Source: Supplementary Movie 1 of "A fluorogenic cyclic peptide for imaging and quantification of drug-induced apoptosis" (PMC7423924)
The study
The authors design small cyclic peptides carrying the environment-sensitive dye Trp-BODIPY, intended to bind negatively charged phospholipids such as phosphatidylserine on the outer face of the plasma membrane and to become brighter on binding. They test one of them, Apo-15, as a probe for apoptosis in cultured cells and in mice.

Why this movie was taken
It tests the probe in live, wash-free imaging. Human BL-2 cells (Burkitt lymphoma line) were UV-irradiated (300 mJ cm-2) to induce apoptosis and kept for 3 h at 37 °C and 5% CO2. Apo-15 (100 nM) was then added and filming began immediately, without washing, on a spinning-disk confocal microscope under live-cell conditions. Single panel: green is Apo-15 (excitation 488 nm, emission 525 nm); there is no brightfield or nuclear channel, so unlabelled cells may not be visible. One frame every 30 s; the printed clock (min:s) runs from 00:00 to 15:30. Scale bar 10 µm.

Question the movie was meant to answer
Does Apo-15 signal on irradiated cells change over time without washing, and if so where, when and against what background?

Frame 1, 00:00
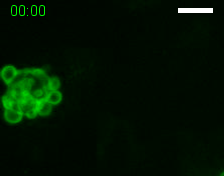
The BL-2 cell, a human B-lymphoma cell, normally keeps phosphatidylserine on the inner leaflet of its plasma membrane, where flippases return any that escapes. In other apoptotic cells, caspases inactivate the flippases and activate the scramblase Xkr8, exposing the lipid as an "eat-me" signal. Caspase-cleaved ROCK1 also drives actomyosin contraction, and pressure then pushes the membrane out into blebs. Apo-15 should report the exposed lipid by brightening on the membrane, so free probe stays dim and no wash is needed. The movie asks which irradiated cells light up, and when.

Three hours after UV, one cell is already well into apoptosis. Its body, roughly 12 µm across, carries rounded blebs of about 3–5 µm, and Apo-15 outlines them as rims around dimmer interiors, as expected for probe bound to the membrane. Signal also crosses the cell body in patches around a darker area. This could be blebs and folds lying over the optical section, or probe that has entered through a leaky membrane and bound internal membranes; one plane cannot decide. Labelling this strong at time zero suggests that the lipid was exposed before filming and that binding is fast. The medium is nearly dark, and very faint patches elsewhere may be unlabelled cells. Another labelled object just enters the field's far corner.

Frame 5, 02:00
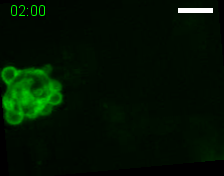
The apoptotic cell holds its shape: the large blebs at its corners keep their places and sizes for two minutes. In other cells, a dynamic bleb typically swells in tens of seconds and is then pulled back by a rebuilt actomyosin cortex within a minute or two. These blebs show no such cycle, so this cell has probably passed its most vigorous blebbing, although slower cycling remains possible.

Smaller protrusions do shift. One bleb on the side facing the open medium settles against its neighbour, showing a sharp rim at 01:00 and a blurred one by 02:00, and a faint bud on the nearby shoulder becomes clearer. Either local pressure is still moving membrane, or blebs are tilting through the optical section.

Apo-15 neither brightens clearly nor spreads, which suggests that binding was near its plateau when filming began. The medium stays dark without washing. The labelled object in the corner was cropped when the frames were rotated for alignment, so its loss says nothing about its fate.

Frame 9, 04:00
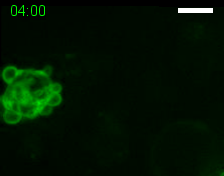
The apoptotic cell remains in a slow, late phase: its large corner blebs persist, still without a cycle of swelling and retraction, although the lower one flattens slightly. The bleb that had blurred at 02:00 regains a sharp rim by 02:30, rounds to about 3 µm and stays beside its neighbour. Its loss and return of sharpness favours movement through the optical section, though slight reshaping is possible. The bud on the shoulder gains a faint rim, so it too is probably a membrane-bound bleb.

Inside the body, a small loop beside the dark area lasts throughout. It may be a bleb seen end-on or an internal membrane, and one plane cannot tell.

Apo-15 signal on this cell is already slipping, by about 7% in these two minutes, while its edges stay as sharp. That fits fully occupied sites with slow photobleaching better than continued binding or loss of focus. The labelled object returns to the far corner as the crop shifts, and a diffuse glow around it strengthens. Next to it, a very faint, broad arc appears at 04:00, perhaps a cell exposing little lipid or one out of focus; a single frame cannot show that labelling has begun.

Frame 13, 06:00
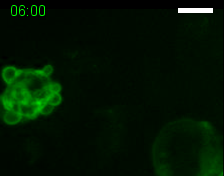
A second cell is now gaining Apo-15 signal. The faint arc seen at 04:00 becomes a continuous membrane outline by 04:30 and roughly doubles in brightness by 06:00, especially at one shoulder and along the flank beside the corner object, which may be part of this cell. The first cell meanwhile dims by about 8% at unchanged sharpness, so brighter illumination or a general focus change is unlikely. Annexin V, an independent phosphatidylserine marker in the paper's companion recording of this field, draws the same rim and shoulder patch over the same minutes, which supports lipid exposed at the surface. That recording also shows this cell faintly and blurred before 04:00, so part of its sudden appearance was probably the cell moving into the optical section.

The cell is smooth, without obvious blebs, and about 20 µm across. It does not widen as its rim brightens, so any swelling came earlier. Diffuse Apo-15 inside the rim surrounds a dark centre, perhaps the nucleus, whereas annexin V there stays low; the small peptide may be reaching internal membranes.

On the first cell, the shoulder bleb lengthens until 05:00, shortens by 05:30, then rounds and leans outward. Weak local pressure or tilting could explain this; the large blebs persist.

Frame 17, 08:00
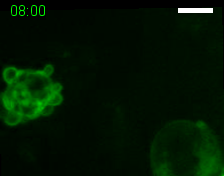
The second cell goes on gaining Apo-15, now more inside its outline than along it. The cytoplasm-like zone on one flank brightens by more than half and turns granular, while the surrounding rim gains little and stays thin and faint. Annexin V on the same cell does the opposite: it strengthens along the rim and leaves the interior nearly dark. Out-of-focus surface would carry both markers, so the granular signal is probably Apo-15 on internal membranes, with the dark centre probably the nucleus, which has little membrane to bind. The small peptide may pass where the larger protein cannot, or cross membrane unaided; the recordings do not separate these. The outline now closes around this flank, so most of that signal belongs to this cell.

Its bright shoulder patch condenses into a small knob by 07:00, about 2 µm wide, that stands clear of the rim by 08:00: a small bleb or an attached vesicle on an otherwise smooth upper surface.

On the first cell, the shoulder bleb lengthens again at 07:30 and shortens by 08:00, as around 05:00. The repeat suggests residual pressure changes or a tethered bleb swinging through the section. The large blebs persist, but Apo-15 on them keeps fading, to about three-quarters of its starting level, probably through bleaching. The medium is still nearly dark.

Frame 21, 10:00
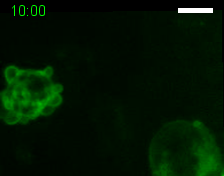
The first cell is still reshaping its membrane, though slowly. A low bulge about 2–3 µm wide appears on its underside beside the lower corner bleb, faint at 08:30, distinct by 09:00 and still there at 10:00. It stays fainter than its neighbours and does not retract, so it could be a small new bleb, pushed out where membrane has come loose from a weakened cortex, or an existing one tilting into the section. The shoulder bleb stays short and sits closer to the body by 10:00, while the opposite corner bleb narrows at its base into a teardrop. Neither bleb pinches off, so this cell is not visibly breaking into apoptotic bodies. Its Apo-15 signal has now fallen by about a third since the start, with edges still sharp.

The second cell is still taking up Apo-15, more slowly: its granular flank gains about a fifth, its rim levels off, and its dark centre begins to brighten slightly. Its knob stays attached. Surface sites may be nearly occupied or their gain balanced by bleaching, while probe continues to collect inside. A weak haze is building in the medium on this cell's side, but both cells remain readable without washing.

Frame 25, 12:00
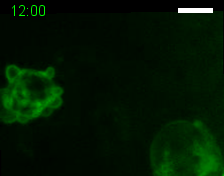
The second cell's dark centre is now filling with Apo-15. The weaker flank sharpens into a streak, granular signal creeps across the lower part of the centre, and this gain exceeds the rise of haze just outside the cell. The brighter flank adds only about a tenth and the rim stays level. Annexin V inside the same cell does not rise, so the labelled interior points to Apo-15 on internal membranes, reached by a leak or by the peptide crossing the membrane. The knob blurs by 12:00, so a small focus shift could alter detail, but not the steady climb over two minutes.

The first cell's membrane keeps rearranging slowly on its underside. The bulge seen since 08:30 has gained a distinct rim by 11:30 and now spans about 3–4 µm, so it is probably a membrane-bound bleb, still without retraction after more than three minutes. The adjoining lower corner bleb loses its crisp curve and flattens, and the bleb on the bulge's other side dims. Fluid pushed between neighbouring blebs could do this, but so could slight rolling of the cell, which carries some blebs into the optical section and others out. The teardrop corner bleb stays attached. Overall Apo-15 labelling goes on fading, to about 60% of its start.

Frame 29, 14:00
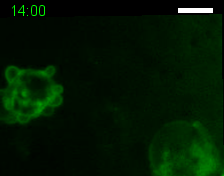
The first cell's membrane goes on shifting slowly, with still no bleb pinching off. The underside bleb rounds and keeps its rim, while the blebs on either side of it fade further. This continued opposite change favours slight rolling through the optical section, though fluid exchange between blebs remains possible. The shoulder bleb leans outward by 14:00, and the smaller flank bleb rounds up with a clearer rim. Inside the body, a compact Apo-15 spot about 4 µm from the place of the earlier loop stands out more, mainly because it keeps its brightness while its surroundings fade; it may be folded membrane or a vesicle. The whole cell is down to about 56% of its starting signal.

The second cell's centre continues to fill: granular Apo-15 now bridges the two flanks across its lower half, while the brighter flank has stopped gaining and the rim stays thin. The knob sharpens again, so the blur at 12:00 was probably focus. The medium on that side brightens too, but less than the cell's centre, so haze accounts for part of this rise and spread of probe inside the cell probably for the rest. Annexin V shows neither the haze nor the filling, so both belong to Apo-15. The labelled membranes still stand out without washing, though contrast on this side is shrinking.

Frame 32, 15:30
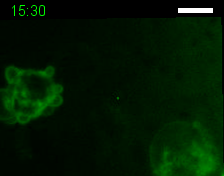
The first cell ends the movie still late in apoptosis, with its large blebs attached and no visible break-up. The underside bleb keeps a crisp, rounded rim. Faint overlapping membrane arcs sharpen beside it by 15:00; annexin V shows a rounded body about 9 µm tall there, running out of the field, so the arcs are probably its edge. It could be a large thin-walled bleb or a neighbouring cell. The compact internal spot persists as the rest fades.

The second cell's centre still brightens, though by now only a little faster than the haze on that side. Its bright flank is level, and its rim and knob look weaker by 15:30, probably from rising background, bleaching or focus rather than lipid loss. A bright speck between the cells at 15:30 could be a vesicle or probe aggregate; one frame cannot tell.

Without washing, then, one cell was labelled from the start and lost about half its signal while staying sharp. Annexin V on it fell as well, so bleaching is the likeliest cause. Another cell gained Apo-15 from about 04:00, first along the rim, then in a flank that levelled near 12:00, and finally across its centre. Whether that cell became leaky would need a membrane-impermeant dye.

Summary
Healthy lymphocytes keep phosphatidylserine on the inner leaflet of the plasma membrane. In other apoptotic cells, flippases are inactivated and caspases activate the scramblase Xkr8 [PMC10938166], exposing the lipid, while actomyosin contraction drives blebbing. Apo-15 should brighten where it binds such lipid.

At 00:00, 3 h after UV, one BL-2 cell was already blebbed and strongly labelled along its membranes. Its blebs rearranged slowly, with no swelling-and-retraction cycle and no visible pinching off. An underside bleb appeared from 08:30, while the lower corner bleb lost its discrete outline, probably partly through rolling. Its Apo-15 signal fell steadily to about half by 15:30. Its edges stayed sharp and annexin V on the same cell also faded, so bleaching is more likely than focus or lipid loss.

A second, smooth cell about 20 µm across gained a faint arc at 04:00, a continuous rim by 04:30–06:00 and a granular flank by 08:00 that levelled near 12:00. Its dark centre kept filling to the end, beyond the rise in nearby haze. Annexin V, in the companion recording of the same field, labelled its rim but left its interior nearly dark. Apo-15 therefore probably reached internal membranes; whether through a leak is unproven.

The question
Partly answered. Apo-15 signal does change without washing, but differently in each cell. The first cell is labelled at 00:00 on bleb rims, the body outline and internal patches, and only fades, so its labelling onset was missed. The second is nearly invisible at 00:00, shows an arc at 04:00, is labelled on rim, knob and flank by 08:00, then gains mainly in its centre. Annexin V shows it faint and blurred before 04:00, so its apparent onset may partly be movement into the optical section; the later brightening at constant width is better evidence of labelling. The medium is nearly dark at first. Haze builds gradually on the second cell's side, mostly after 10:00, and erodes contrast there, but labelled membranes remain readable. Annexin V shows no such haze, so it comes from Apo-15 signal. Annexin V agreement supports surface phosphatidylserine on both cells, but two cells, one optical plane, no unirradiated control and no caspase or permeability marker cannot establish apoptosis specificity or typical timing.

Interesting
1. The second cell labels without widespread blebbing and takes up Apo-15 inside, while annexin V stays at its surface. A size-selective leak could explain this: in other cells, permeabilization during secondary necrosis releases small dextrans more readily than large ones [PMC8720079]. The peptide may instead cross intact membrane. Moderate confidence that the signal is internal, low for the route. Test: add a membrane-impermeant DNA dye, dextrans of several sizes and a caspase-3/7 reporter, and take z-stacks.

2. Thin membrane arcs beside the first cell's lower corner bleb run out of the field. Annexin V shows them bounding a rounded body, about 7–8 µm tall from about 05:00 and 9 µm by 12:00. It could be a large, thin-walled bleb swelling as the cell nears secondary necrosis, or a neighbouring cell rolling into view. Low confidence. Test: wider-field z-stacks with a membrane dye, with and without osmotic support.

3. The first cell's blebs persist for minutes without retracting, suggesting that its cortex no longer reassembles beneath them. Moderate confidence for persistence, low for the cause. Test: image an F-actin or myosin reporter alongside Apo-15, and add a ROCK inhibitor before or after blebs form.

